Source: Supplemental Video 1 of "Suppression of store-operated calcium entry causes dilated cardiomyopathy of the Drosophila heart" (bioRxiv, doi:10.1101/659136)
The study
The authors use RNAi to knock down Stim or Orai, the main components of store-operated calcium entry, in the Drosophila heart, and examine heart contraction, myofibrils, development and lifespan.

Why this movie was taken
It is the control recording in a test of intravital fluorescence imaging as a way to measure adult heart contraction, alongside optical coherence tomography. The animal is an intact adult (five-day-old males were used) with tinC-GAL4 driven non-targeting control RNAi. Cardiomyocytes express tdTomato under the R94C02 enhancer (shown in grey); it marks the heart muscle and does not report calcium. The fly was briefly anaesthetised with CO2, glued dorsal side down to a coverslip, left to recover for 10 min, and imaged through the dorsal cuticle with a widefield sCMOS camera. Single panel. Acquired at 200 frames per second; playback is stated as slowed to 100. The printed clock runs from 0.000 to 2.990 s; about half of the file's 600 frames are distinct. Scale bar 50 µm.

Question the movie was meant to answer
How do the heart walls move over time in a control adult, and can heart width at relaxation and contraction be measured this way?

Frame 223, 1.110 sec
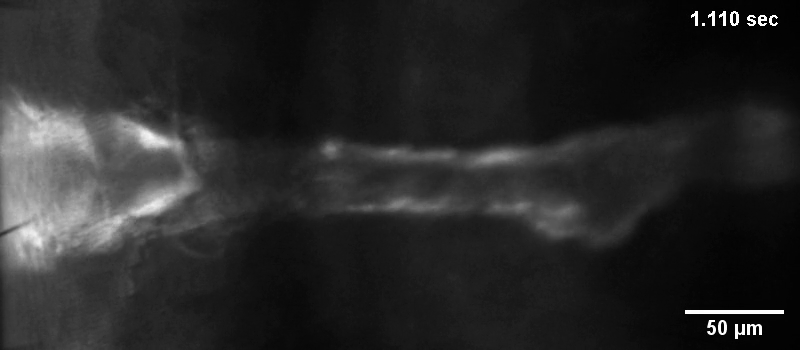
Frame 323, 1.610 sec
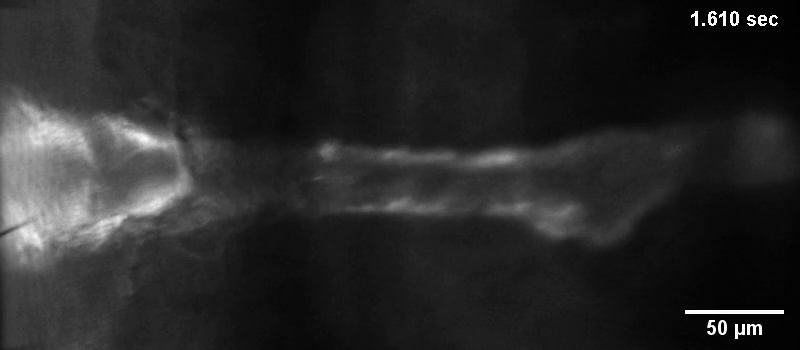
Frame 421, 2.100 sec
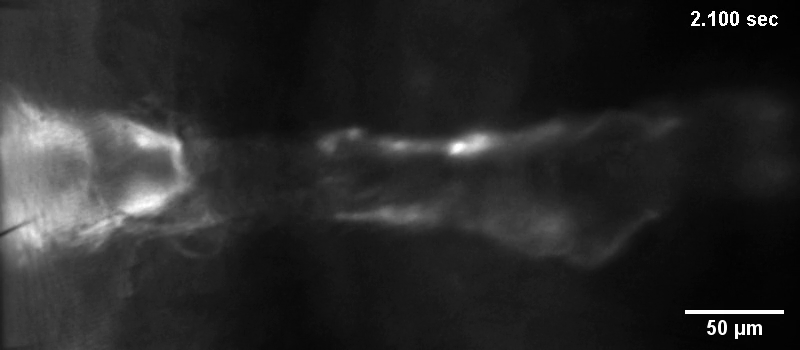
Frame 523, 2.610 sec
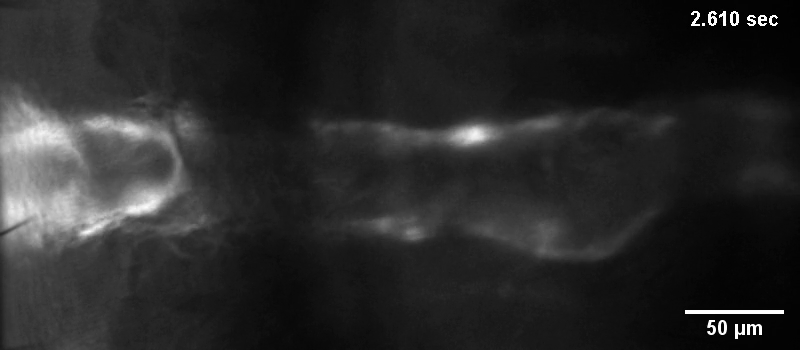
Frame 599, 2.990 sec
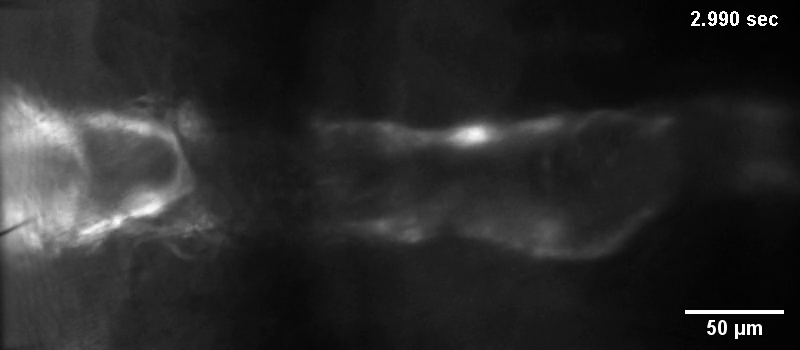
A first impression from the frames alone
Much of the reversed 'shortening' may be passive deflation of an overfilled tube. Seen: the neck rests near 36 µm in forward beats but springs to about 51 µm in reversed beats, then narrows continuously over about 75 ms to about 25 µm. The kymograph changes from flat-topped beats with steep closure to sharp peaks with a quick rise and a slower, curved fall. Inference: the drop from 51 to about 36 µm could be elastic recoil or outflow after an upstream pulse, and only the later part need be active contraction. Fractional shortening would then overstate muscle performance in reversed beats, since the contracted width is not tighter than before. The upstream pump itself is not in view.

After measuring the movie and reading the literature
Reversed fly heartbeats overfill the neck, inflating shortening
In one control fly, all six reversed heartbeats stretched the narrow part of the heart well beyond its resting width, so the usual contraction score rose although the tube closed slightly less tightly; whether the following narrowing is passive deflation or active contraction was not tested, and the wall motion gives mixed clues.

Whether the narrowing is passive cannot be decided here: there is no calcium or voltage signal and no blocked upstream segment. What can be measured is wall position, in one control fly and one switch of beat direction: fifteen forward beats, a pause, six reversed beats. In forward beats the right chamber narrows first, then neck, then left; after frame 436 the left widens first and the neck follows about 10 ms later.

The neck change is real. Between the bright walls, it rests near 36 µm, is stretched to 51 µm in 6 of 6 reversed beats, and closes to 24.5 µm, compared with 21.7 µm forward. Shortening rises from 38.5% to 52%, although the tube ends less closed; from resting width, reversed shortening is 32%. An outer-edge measure agrees. Static tissue does not move and frames are continuous. At this site in this fly, overfilling inflates shortening.

The clues on passive deflation conflict. For it: the fall has two slopes in 6 of 6 reversed beats, breaking near the neck's resting width, forward neck falls mostly lack this, and at equal width reversed narrowing is slower; the ridge trace slows and speeds up again. Against it: the break comes at a similar width at sites resting at 41 to 57 µm, and the right chamber falls fast-then-slow in forward beats from rest. Also, both flanks fall below their own pause widths 9-17 ms after the neck peaks, in 6 of 6 beats, while the neck is still 12-15 µm above rest. That suggests early activity nearby, but does not show it in the neck: neck and right chamber peak in the same frame, the right flank crosses first in one beat, and lags within the field show no clean wave. I give mostly-passive deflation about 30%.

The reader placed the pump outside the view. Part of the upstream chamber is visible, but 80-90% of neck filling is over when it peaks, so the source probably lies further left (inference).

The Stim RNAi adult also reverses: its left chamber goes from lagging by 12 ms to leading by 15 ms. Its neck does not overfill clearly (-4.7 to +1.3 µm against forward peaks at five sites), and its contracted width is not consistently wider. One fly per genotype cannot separate knockdown from individual differences. Larval movies show no obvious reversal.

Supplementary Figure S3 plots regular beats, and nothing I read in the paper discusses direction. Klassen 2017, the nearest paper opened, marks both epochs without comparing widths in passages read. That preload alters fractional shortening is established knowledge; this is a small new example.

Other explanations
1. Mostly passive recoil/outflow to rest width, then active closure (the reader). For and against as above. About 30%; untested.
2. Active contraction from near the peak, slowing with load or muscle length. For: same fast-slow shape in forward right-chamber beats; flanks below rest early in 6 of 6. Against: no activation signal; forward neck falls lack the break; reversed narrowing slower at equal width. About 30%.
3. A mixture of 1 and 2, about 35%.
4. Visible left chamber squeezes the neck open: weak as main cause, since 80-90% of neck rise is done when it peaks (6 of 6). The source further left is out of view and inferred.
5. Tube rotation, oval-to-round change or depth shift: static tissue fixed, both walls move outwards; not excluded in a single plane. About 5-10%, applying to the overfilling itself.
6. Alary muscle widening: no evidence either way, not tested.
7. Splice or repeated frames: excluded.

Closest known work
Nearest, opened: PMC5362267 (Klassen 2017). Same marker and intravital method; periodic reversal reported, anterograde and retrograde epochs shaded in Figure 1E, FS and stroke volume from EDD and ESD. Passages read do not compare width or FS by direction; its figure could not be viewed and may show a difference. Left as new: a measured direction-dependent overfilling and FS rise, in one fly.
PMC2944847 (mosquito; opened): directional contraction periods and reversal rates; passages read give no heart width by direction.
PMC6121077 (mosquito; keyword-read): retrograde flow; nothing returned on wall distension.
PMC11925464 (fly valves; opened): adult valves permit periodic retrograde flow; no overfilling in passages read.
Wasserthal 2007, Dulcis and Levine 2005, Slama 2010: seen only as citations. PMC2994925: not available. The search covers open papers only.

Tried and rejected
Cross-correlation lags inside the neck field gave no clean left-to-right wave: in reversed beats both ends widen 3-6 ms before the neck, and the neck narrows 3-5 ms before the ends. I relied on left-chamber timing instead, which resolves left-before-neck widening but not neck-before-right. Bright-spot axial position jumps between spots, not used. End-cap tracking was stepwise, not used. Simple edge tracking beyond x 560 failed. Exponential fit: computed, not printed, not used. First slope script crashed, rerun. Break at x 530-540 is scattered (44 +/- 4 µm, 50 ms) and outside the common 40-42 µm value. Movie 2 at x 120 is mistracked. Larval Stim RNAi ran out of memory, redone.

